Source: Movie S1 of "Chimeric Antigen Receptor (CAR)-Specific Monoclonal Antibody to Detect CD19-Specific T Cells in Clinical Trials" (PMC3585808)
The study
The authors made a mouse monoclonal antibody against the CD19-binding part (scFv) of a chimeric antigen receptor (CAR) carried by engineered human T cells, and tested its specificity and its effect on T-cell function in culture.

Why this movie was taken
It is the control-antibody condition of a live co-culture test. Primary human T cells expressing the CD19-specific CAR CD19RCD28 were labelled with an anti-Fc F(ab')2 fragment that binds the CAR's stalk rather than its scFv (shown in pseudo-red; PE-conjugated per the caption, APC per the methods). They were mixed 2:1 with CD19+ Daudi β2m B-cell tumour cells expressing EGFP (green). Single panel, Nikon Biostation IM, fixed focal plane, 37°C, 5% CO2. The caption says one CAR T cell is shown with tumour cells. One frame every 2 min for 2 h; clock at top left (h:min:sec). Scale bar 5 µm.

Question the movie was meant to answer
How do CAR T cells and tumour cells behave together over time when the CAR stalk is bound by the control antibody?

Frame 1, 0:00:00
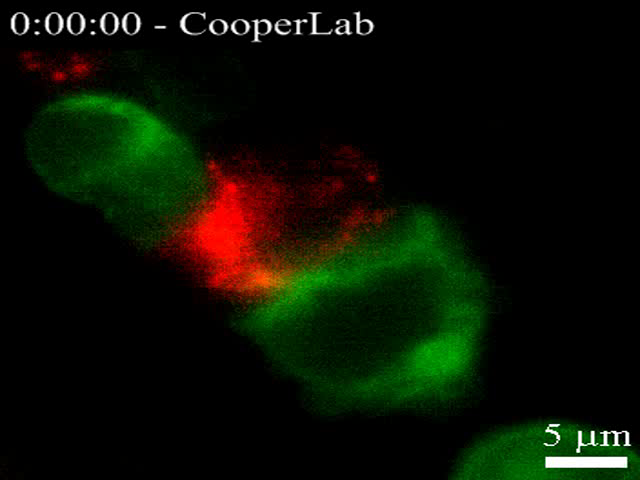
A T cell carrying the CD19-specific CAR is already engaged with two Daudi B-cell tumour cells when filming starts, lodged between them and touching both. The CAR's scFv recognises CD19 on the B cell, and its CD28 and CD3ζ signalling domains then activate the T cell. In other work, engaged CARs cluster at the contact, the T cell's cytoskeleton polarises, and perforin and granzymes are released toward the target. Here the anti-Fc fragment marks the CAR stalk and should leave the scFv free, so the movie asks whether recognition and killing proceed with that label attached.

The CAR label is strongly uneven: it is densest where the T cell faces the gap between the two targets and extends along the larger one, while the rest of the T cell carries faint signal and scattered puncta. This fits CAR gathering at a synapse, although antibody-induced capping, internalised CAR or folded membrane could look similar. Overlap with EGFP at the contact may be out-of-focus light rather than transferred material.

Both targets still retain EGFP, so their membranes have not grossly ruptured. The larger one holds it mainly in a cytoplasmic rim around a dim interior, probably the nucleus. Early injury cannot be excluded, and contact began before the first frame.

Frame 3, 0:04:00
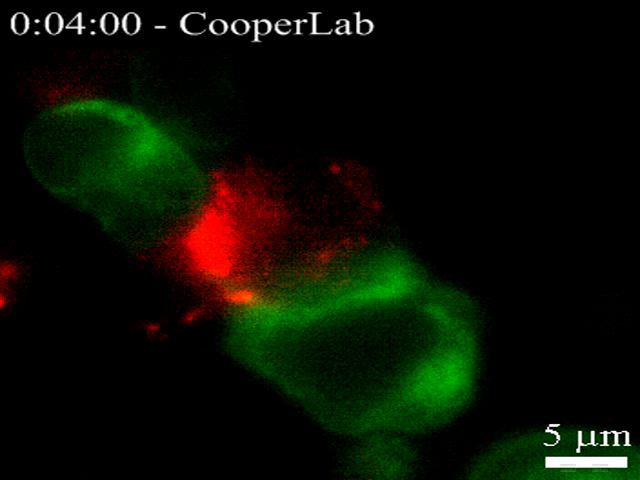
The T cell holds both targets and keeps most of its labelled CAR at the junction between them, so the polarised arrangement is stable over minutes, as expected of a sustained synapse. The main CAR mass becomes more compact, and the label reaching the larger target narrows to a small bright focus at the edge of that contact. CAR may be gathering into clusters there, though a slight tilt of the cells through the fixed focal plane could also sharpen it.

Labelled puncta now trail outward from this focus, beyond the T-cell body: one clump at 2 min, then a short string by 4 min. They may sit on a thin membrane process or be shed fragments. More label has appeared farther out, so a second T cell could also be their source.

The larger target changes shape along the T cell but keeps its EGFP. A faint EGFP lobe appears at its far side, either a bleb or a neighbouring cell; one frame cannot establish injury.

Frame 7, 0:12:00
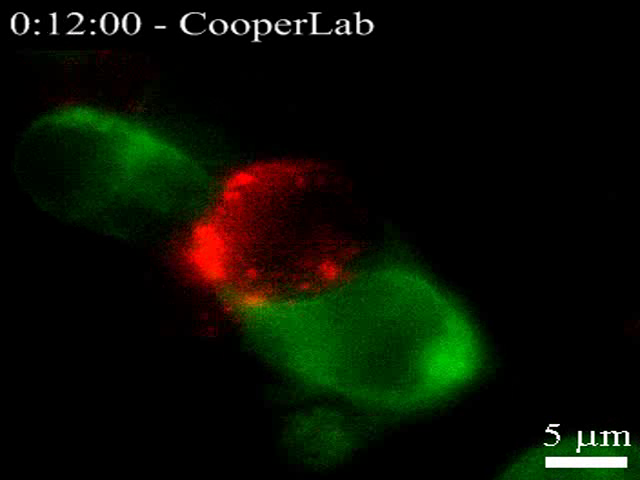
The T cell keeps both targets engaged while its CAR redistributes. The dense mass beside the smaller target contracts into a narrower band at the T cell's edge, and discrete puncta become clearer along the larger target's contact from 10 min. This fits CAR microclusters or internalised receptor, but antibody cross-linking or a focus shift could contribute. The T cell also looks rounder, settling into a smooth, curved contact with the larger target.

That target's dim interior partly fills with EGFP, mainly between 8 and 12 min, leaving a smaller dim patch as the angular outline smooths. Cytoplasm may be redistributing as the cell rounds, or the cell may have rolled through the fixed focal plane. Unlabelled EGFP can pass nuclear pores, so calling the dim region a nucleus was tentative. Retained EGFP argues against gross lysis, so killing is not yet shown.

The small EGFP body is separated by a clear dark gap at 8-10 min, making an attached bleb less likely, although its faint edge lies close against the target again at 12 min. It may be a neighbouring cell or a detached fragment.

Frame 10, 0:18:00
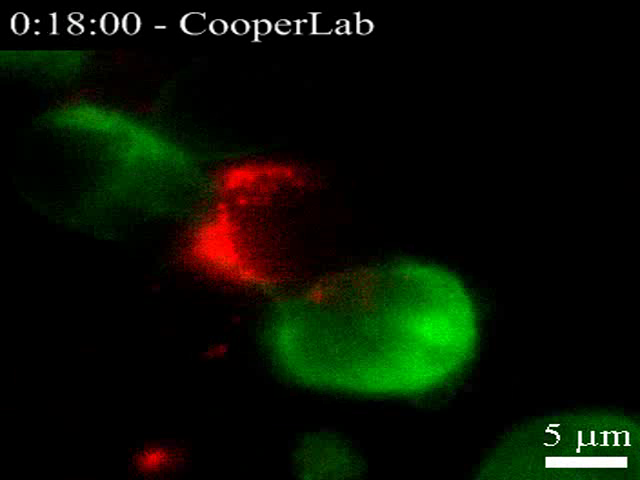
The larger target is rounding up and partly disengaging from the T cell, while the contact with the smaller target persists. Its tapered end draws back between 14 and 18 min, leaving a compact oval and a thin EGFP strand that still runs along the T cell's edge, like a retraction fibre. Its projected area falls by about a quarter from 12 min, to roughly 95 µm², as its EGFP brightens. Cortical contraction with loosening adhesion would make a flattened cell thicker and brighter in this way; early volume loss is possible, and rolling or focus may contribute. Its strong EGFP argues against lysis.

The T cell's CAR puncta along this contact merge into a diffuse band by 16 min. By 18 min most remaining CAR lies toward the smaller target and the gap, with a faint patch and one punctum over the larger target's edge. These may be a thin T-cell protrusion or membrane left on the target; overlap in one focal plane cannot prove transfer.

The target's original dim interior narrows to a faint band at 14 min and is gone by 16 min, when a dim zone lies toward the T cell instead. The cell has probably turned or reorganised around an off-centre nucleus. The small EGFP body shifts independently, further weakening the attached-bleb reading. A larger labelled body crosses nearby at 14 min, making a second T cell or labelled debris a plausible source of the outlying puncta.

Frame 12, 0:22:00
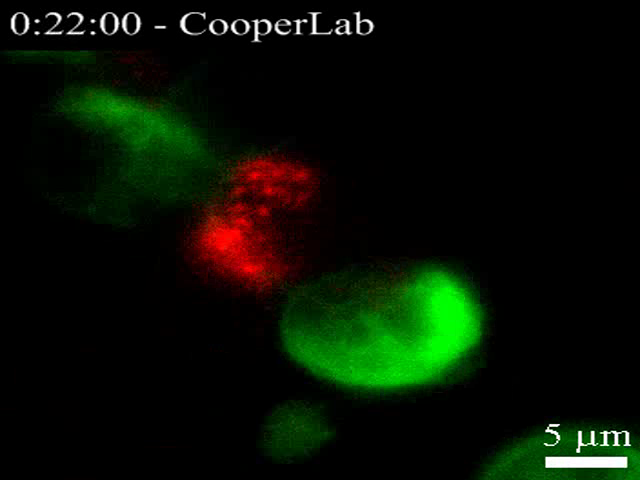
The T cell keeps its contact with the smaller target while its link to the larger one thins further. At 20 min a pointed corner of the larger target still reaches the T cell, as if adhesion were holding it under tension. By 22 min that corner has rounded off and only a narrow apposition remains, so the link probably released or slipped out of focus.

The faint CAR signal over the target's edge spreads into a strip, then nearly fades while the T cell's main CAR stays bright. This favours a withdrawing or defocused T-cell protrusion over lasting transfer. CAR on the T cell breaks from a dense crescent into many puncta, consistent with microclusters or endocytosed receptor, or with rotation exposing another surface.

The larger target continues to shrink in outline, from about 94 to 82 µm², while its EGFP becomes much brighter: the strongest signal grows from about 3 to 12 µm² and gathers opposite the T cell, leaving a dim side facing it. The cell is becoming thicker, denser or both, through rounding, cortical contraction or water loss; turning of an off-centre nucleus or better focus could add to the asymmetry. EGFP retention still argues against lysis. The outlying labelled puncta vanish by 20 min, so they were probably mobile debris or part of another cell.

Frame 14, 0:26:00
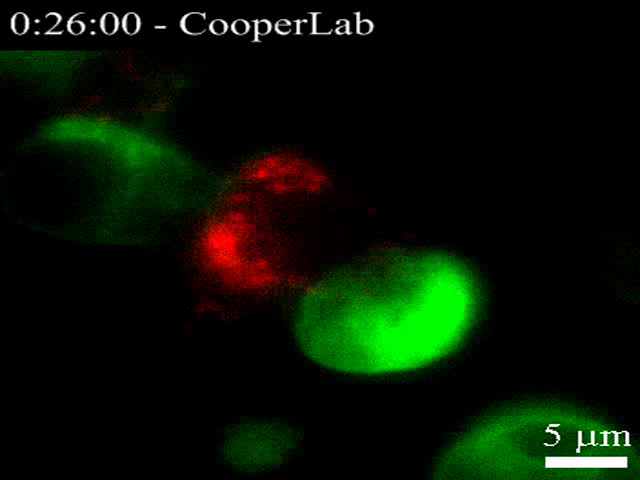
The larger target finishes rounding into a compact, EGFP-dense oval while the T cell holds the smaller target through a narrow tapered neck. The larger target's outline falls to about 76 µm², roughly 40% below its starting area, and its brightest EGFP region reaches about 20 µm², spreading around its lower side mostly after 24 min. Rounding from a spread shape explains some of this, and shrinkage of an injured cell could explain the rest; one focal plane cannot give volume. Both targets retain EGFP, so lysis is still not shown.

The T cell regains, or reveals, a slender link to the larger target. By 26 min a thin CAR-positive strand reaches the target's near corner, so that link had probably not fully released at 22 min. The T cell's central CAR puncta disappear, leaving a patchy peripheral crescent around a dim interior. Receptor may be moving along the membrane or into vesicles, but rotation through the focal plane would do the same. The densest CAR now sits beside the smaller target's neck rather than squarely on it, so a stable synaptic cluster is less certain.

Faint CAR signal persists over the larger target's upper edge, which weakens my earlier withdrawal reading; an out-of-focus protrusion or transferred membrane remains possible. The small EGFP body drifts away, so it is not an attached bleb.

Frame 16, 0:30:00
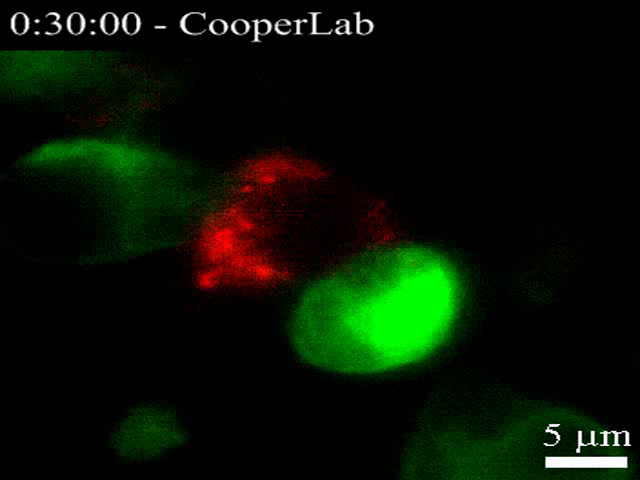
The T cell rebuilds a broad contact with the larger target instead of letting it go. Its faintly labelled body spreads along that cell's upper side, with scattered CAR puncta there at 28 min and a clear CAR-positive edge at the target's shoulder by 30 min. Renewed adhesion and actin-driven spreading could do this, though the T cell may also have rolled into focus. The faint CAR I saw over this target earlier was therefore probably the T cell's own margin, not transferred membrane.

The CAR does not concentrate along the new contact. Its densest mass stays on the opposite flank, near the smaller target and the free surface, where the outlying puncta give way to one bright spot at the edge. Antibody-capped or internalised CAR may be held there, so dense label alone is a poor guide to the active synapse.

The smaller target lies closer along that flank. The larger target is slightly more compact, with its bright EGFP gathered away from the T cell, and neither target shows lysis.

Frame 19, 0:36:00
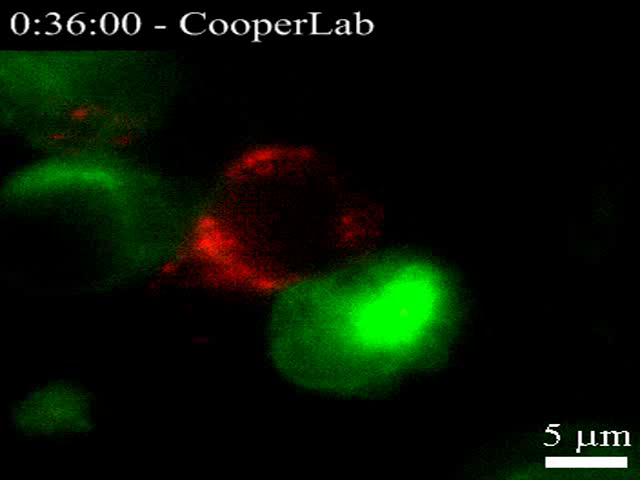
The larger target shows its first abrupt change, possibly early injury. Its smooth oval outline holds until 34 min; by 36 min the cell looks broader, its far edge is lobed and blurred, and its brightest EGFP has shrunk to a smaller core. In other work, cells hit by perforin and granzymes swell and bleb as calcium enters and the cortex weakens. Rolling or defocus could also do this, though the T cell stays comparably sharp. Substantial EGFP remains, so gross lysis is not shown.

The T cell meanwhile keeps both contacts. Its CAR forms a patchy rim around a dim interior, and the dense band along its lower flank now reaches the larger target's near corner, so CAR is no longer confined away from that contact. CAR puncta at the target's other shoulder fade at 32 min, then return as a small rounded lobe, probably a membrane ruffle. A CAR-positive tail also stretches beneath the smaller target's neck.

Separate CAR-labelled puncta persist near another tumour cell, supporting a second, mostly out-of-focus T cell, though debris remains possible.

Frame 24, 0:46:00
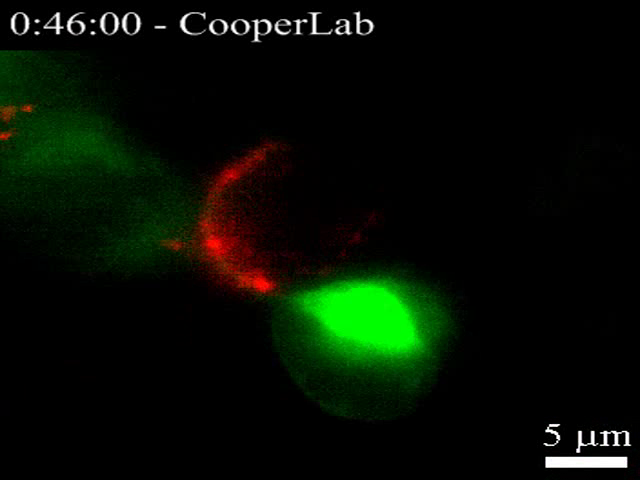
The larger target keeps reorganising after its abrupt change at 36 min, and injury becomes more plausible but is still unproven. Its EGFP-rich mass shifts stepwise from the far flank to the T-cell side between 38 and 42 min, then forms a sharp-edged wedge pointing at the contact. The rest of the cell dims into a smooth, rounded compartment with a faint rim. This could be a ballooning bleb filled with dilute cytosol beside condensed cytoplasm, as in other dying targets. However, the steady turn also fits whole-cell rolling that brings an off-centre nucleus away from the T cell. The lobed edge smooths out and overall size barely changes, which weakens my swelling reading. Strong retained EGFP argues against complete lysis.

The T cell's CAR thins into a continuous crescent facing the smaller target and ending in a bright focus at the larger target's near corner, renewing the case for synaptic enrichment, though antibody capping remains possible. The T cell's total CAR signal has fallen smoothly to under 40% of its starting value, so bleaching probably accounts for much of the thinning. The labelled lobe on the T cell's opposite side shrinks to a few puncta, probably a retracted or defocused ruffle.

The smaller target blurs as a second, out-of-focus EGFP+ cell overlaps it, so neither its condition nor its hold on the T cell can be judged.

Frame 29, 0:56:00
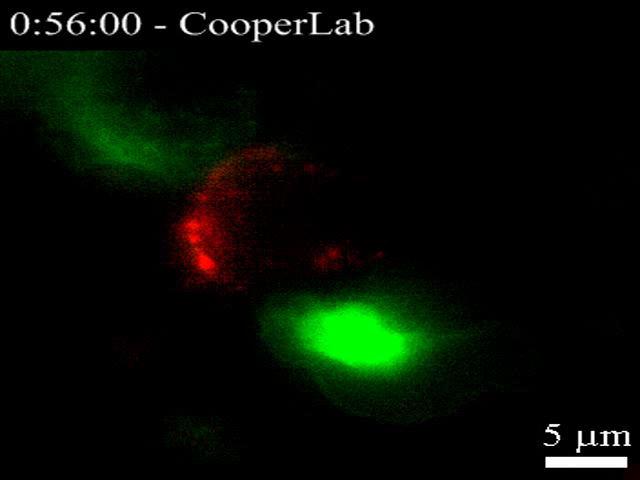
The larger target is losing its rounded form, which strengthens the case for injury without proving it. Its dim compartment keeps a smooth edge until about 50 min, then pushes out sideways at 54 min and becomes a broad, very faint lobe by 56 min, while the EGFP-bright wedge shrinks to a compact oval core. Simple rolling would not readily extend the outline this way, so a ballooning bleb beside condensed cytoplasm now looks more likely; a thin cell protrusion or defocus could still look similar. The bright core argues against complete lysis.

The T cell's link to this target weakens. Its CAR focus stays near the target's corner until 52 min, then moves back along the flank as a gap opens, so the enrichment I saw there was not a lasting synaptic cluster. A few CAR puncta gather near the target's upper side, probably on the T cell's margin or in vesicles.

An EGFP crescent around a dim interior resolves against the T cell's upper flank from 50 min. Its lower edge lies well above where the smaller target's was, and its bright side is reversed, so this may be the overlapping second tumour cell rather than the smaller target after a turn. The T cell therefore keeps a tumour neighbour there, but its identity is no longer certain.

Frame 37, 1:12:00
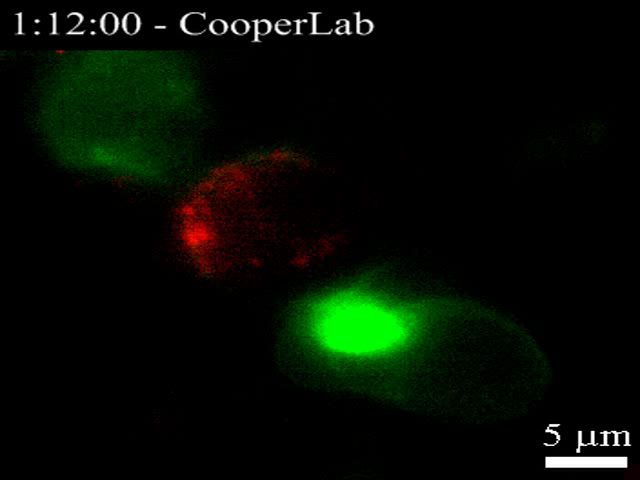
The larger target now looks injured: it balloons outward while its EGFP-bright core stays compact. The dim lobe is irregular and scalloped until about 64 min, rounds at 66 min, turns pointed and uneven at 68 min, then smooths again from 70 min, as an expanding bleb under unsteady pressure or cortical pull might. By 72 min it is a thin-rimmed compartment larger than the core. Water entry after membrane damage, with the cortex detaching, could inflate it this way, and the smooth rim suggests a membrane that still holds its shape. Free EGFP should equilibrate within seconds through a continuous cytosol, so the persistent contrast implies trapped or condensed cytoplasm, a barrier between compartments, a large thickness difference, or a second, dim cell lying behind. Perforin-driven killing is plausible but not shown directly.

The T cell stays beside it without spreading over the balloon. Its CAR moves inward from the far flank by 62-66 min, then lies at the edge again, while changing puncta face the target across a narrow gap.

The tumour neighbour on the T cell's upper flank appears as a rounded, EGFP-filled body from 60-62 min, either through a focus change or because another cell has moved in. It then draws slightly away from the T cell; faint CAR puncta beneath it could be transferred membrane or debris.

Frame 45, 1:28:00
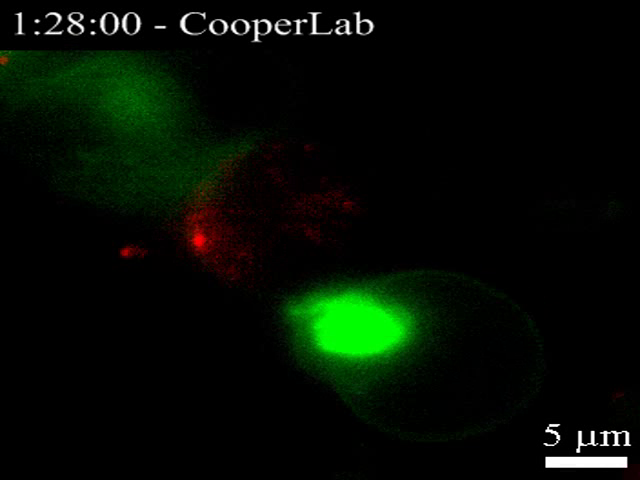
The larger target's dim compartment enlarges and then rounds, strengthening the case for injury. It is stretched at 72 min and loses most of its interior EGFP by 78 min. Its far end reaches about 12 µm from the core's centre by 78-82 min, then shortens by about 1 µm as the balloon widens from roughly 6-7 µm to a sphere about 10 µm across by 88 min. This fits water influx into a membrane under pressure, with tension pulling the stretched lobe into a sphere. The thin rim runs smoothly into the EGFP-bright part, making a second cell behind less likely. A rim around a dark interior suggests a swollen vacuole under thin cytoplasm or a very dilute bleb. The persistently bright core argues against complete lysis; perforin delivery remains unproven.

The T cell disengages further from this target: its facing CAR puncta shift toward its free side after 82 min. They are not quite separate, because a fine EGFP strand, clearest at 82 min, runs from the target's pointed corner to the T cell's lower edge. It looks like a membrane tether drawn out of the target, and only a short stub remains by 86-88 min.

The neighbouring tumour signal, though blurred, extends along the T cell's flank by 86-88 min, through renewed adhesion or overlap with another cell. CAR condenses to one focus near that contact's lower end, not along it. The nearby CAR-positive particle now lies clear of both cells, favouring shed material over membrane transferred to the target.

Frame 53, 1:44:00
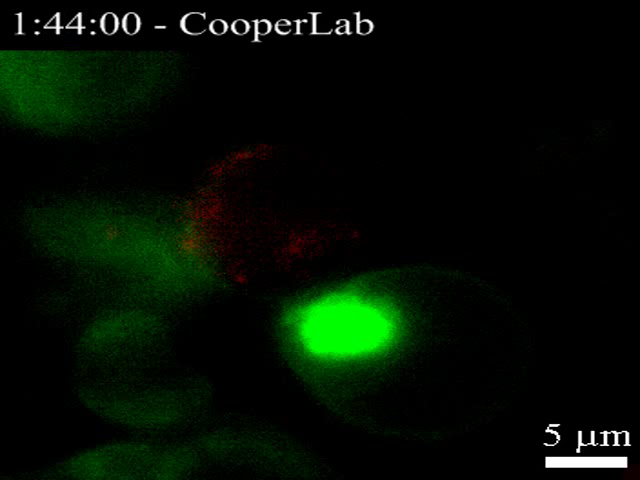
The larger target has stopped ballooning. Its thin-rimmed compartment holds a similar size for 16 min, so water entry is probably balanced by membrane tension or ion transport. The rim almost disappears at 1:32 and returns at 1:34, so a tilt or focus change can hide it without rupture. The cell has not burst, and the EGFP core stays compact and bright, though the display is saturated there and a modest leak would not show. The injured-looking cell is therefore in a stalled state short of complete lysis. Its pointed corner blunts by about 1:36, as if a residual tether had released or retracted.

The T cell stays put. Its CAR forms a crescent along the flank facing the neighbouring tumour cell from 1:34, and the bright focus there fades by 1:44. Other puncta drift toward the ballooned target without clustering at it. Total CAR signal is now only about an eighth of its starting level after a smooth, near-exponential fall, so bleaching is the simplest reason for the general dimming; endocytosis or defocus could add to it.

The blurred EGFP mass on that flank separates into two bodies by about 1:38, one leaving and one staying against the T cell, so overlap rather than spreading probably widened it earlier. More tumour cells drift past and overlap the damaged target at 1:38-1:42, out of focus, with no clear engagement by the T cell.

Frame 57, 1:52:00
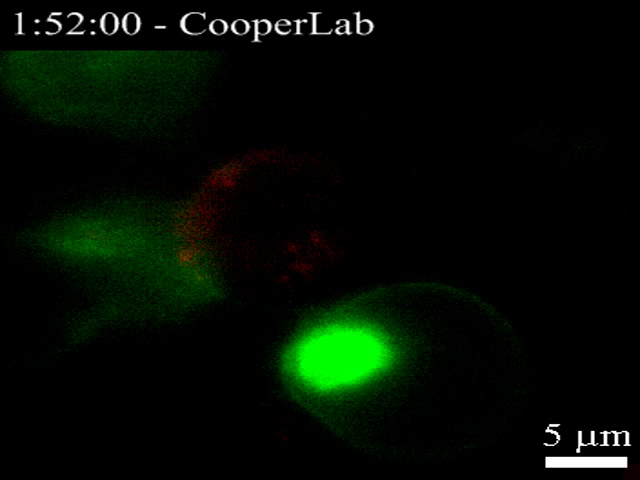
The ballooned target stays in its stalled, unburst state while drifting off the T cell and turning slightly. Its core shifts about 2 µm away from the T cell, fastest after 1:50, and the dark gap between the cells widens. The EGFP core and thin-rimmed compartment move together with little change in size, which supports one damaged cell over two overlapping ones. The drift looks passive, as expected once adhesion is lost, and the saturated core still hides any slow leak.

The T cell does not follow. Its CAR crescent stays along the flank pressed against the neighbouring tumour cell, with one focus recurring at that contact throughout, so the fading I noted at 1:44 was not a lasting loss of receptor. A retained synapse could hold it there, but antibody capping remains possible. CAR puncta nearer the ballooned target gather and scatter between frames, more like mobile vesicles or membrane ruffles than a synapse.

The neighbour keeps a tapered edge against the T cell. The tumour cells below leave by 1:50, so they were passing through the focal plane without visible engagement.

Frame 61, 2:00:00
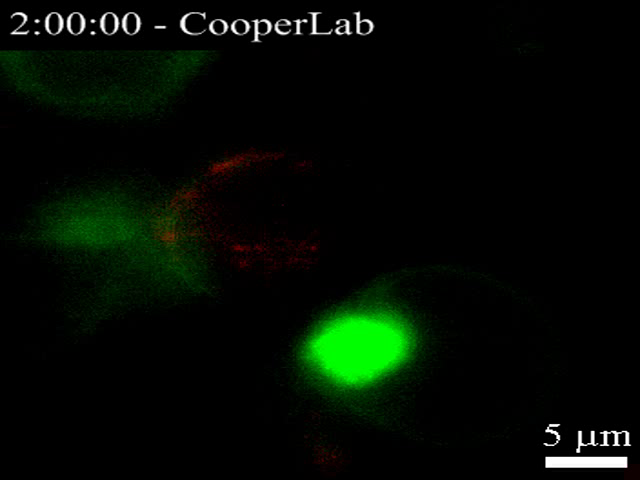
The damaged target ends the movie ballooned but unburst and about 1 µm farther from the T cell. It moves away until 1:56, then comes back slightly, as a loosely held or unattached cell would. Its compartment's far edge ends about 1 µm farther from the core, so the balloon may have stretched slightly or turned. Its rim is very faint at 1:58 and partly visible again at 2:00, which makes defocus or tilt likely, although thinning of the membrane-bound cytoplasm or EGFP loss remains possible; the still-saturated core cannot distinguish these.

The T cell keeps its CAR crescent and contact focus against the tapered neighbour, consistent with a persistent contact or antibody-capped receptor. Its label has fallen to about a tenth of the starting signal, so weak CAR at other contacts could now go unseen. The puncta facing the ballooned target rearrange between rows and clusters across an open gap, which argues against a stable synapse with it. A CAR-positive spot over the neighbour lasts until 1:56, then vanishes, and more labelled material appears beneath the damaged target; transferred membrane, debris or another cell could explain either.

With the stalk labelled, this T cell sustained tumour contact and one contacted target developed probable injury. Lysis and CAR-dependent killing remain unproven.

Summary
A CD19-specific CAR lets a T cell recognise B cells through its scFv; CD28 and CD3ζ signalling then drives adhesion and, in other work, perforin and granzyme release. Here the T cell was already touching two EGFP+ Daudi cells at 0:00, with stalk-labelled CAR densest near the junction between them. The larger target rounded up between 0:12 and 0:26: its projected area fell about 40% from the start and its mean EGFP more than doubled, as rounding, condensation or both would produce. Its link to the T cell thinned by 0:22, then broadened again by 0:30. At 0:36 its outline became lobed and its brightest EGFP contracted. From 0:54 a dim compartment pushed outward, becoming a thin-rimmed sphere about 10 µm across by 1:28 beside a compact, EGFP-bright core, while a fine EGFP tether briefly joined the target to the T cell (1:20-1:26). Water entry after membrane damage probably inflated it. Growth then stalled, and the target separated and stayed unburst to 2:00. The T cell did not follow; its CAR crescent remained against a neighbouring tumour cell, but cells overlapped there from about 0:44 and this may not be the original smaller target. CAR label fell smoothly to about a tenth, halving every 36 min or so, most simply by bleaching.

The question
The movie answers this partly. With the CAR stalk labelled, the T cell contacted tumour cells from the start, loosened and renewed contact with one (0:22-0:36), and that target later developed probable injury (0:36-1:28) before separating. This is compatible with the control antibody leaving recognition and killing intact. It does not prove it: contact began before filming, no perforin, calcium or death reporter was used, EGFP was retained, and spontaneous death or phototoxicity could look similar. The companion movie with the scFv blocked sharpens this caution. Its caption reports synapses without tumour lysis for over six hours, yet one tumour cell there, with no labelled T cell visibly attached, grows a similar thin-rimmed balloon between about 3:15 and 5:05. Ballooning with retained EGFP is therefore not by itself a signature of CAR killing, although here it came earlier and in a contacted cell. One T cell cannot show CAR dependence or the antibody's effect.

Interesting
First, the damaged target kept a bright EGFP core beside a dim balloon for about an hour. Condensed or trapped cytoplasm, or a swollen vacuole, could explain this. I am fairly confident of the two compartments, less of their nature or cause. Confocal stacks with membrane and nuclear dyes, propidium iodide, annexin V and EGFP photobleaching, with tumour cells alone under the same light, would test it.

Second, dense CAR often lay away from the larger target's contact, including during renewed spreading at 0:30. The antibody may have capped or internalised the receptor, or another contact may have held it. Clusters may also be brief: in other work, CD19 CARs with CD28 signalling gathered quickly at the contact and then fell, with targets losing a viability dye within about 20 min [PMC11721525]. Confidence is moderate, given one focal plane and fading label. Fluorescent-protein-tagged CAR, with and without the fragment, plus surface-quench or endosome markers, would separate these.

Third, the T cell stayed against a neighbour as the injured target drifted away, possibly switching engagement toward a next target. Confidence is low, because overlapping cells blur identity. Longer 3D tracking with calcium, lytic-granule and target-death reporters, including CD19-negative neighbours, would test it.

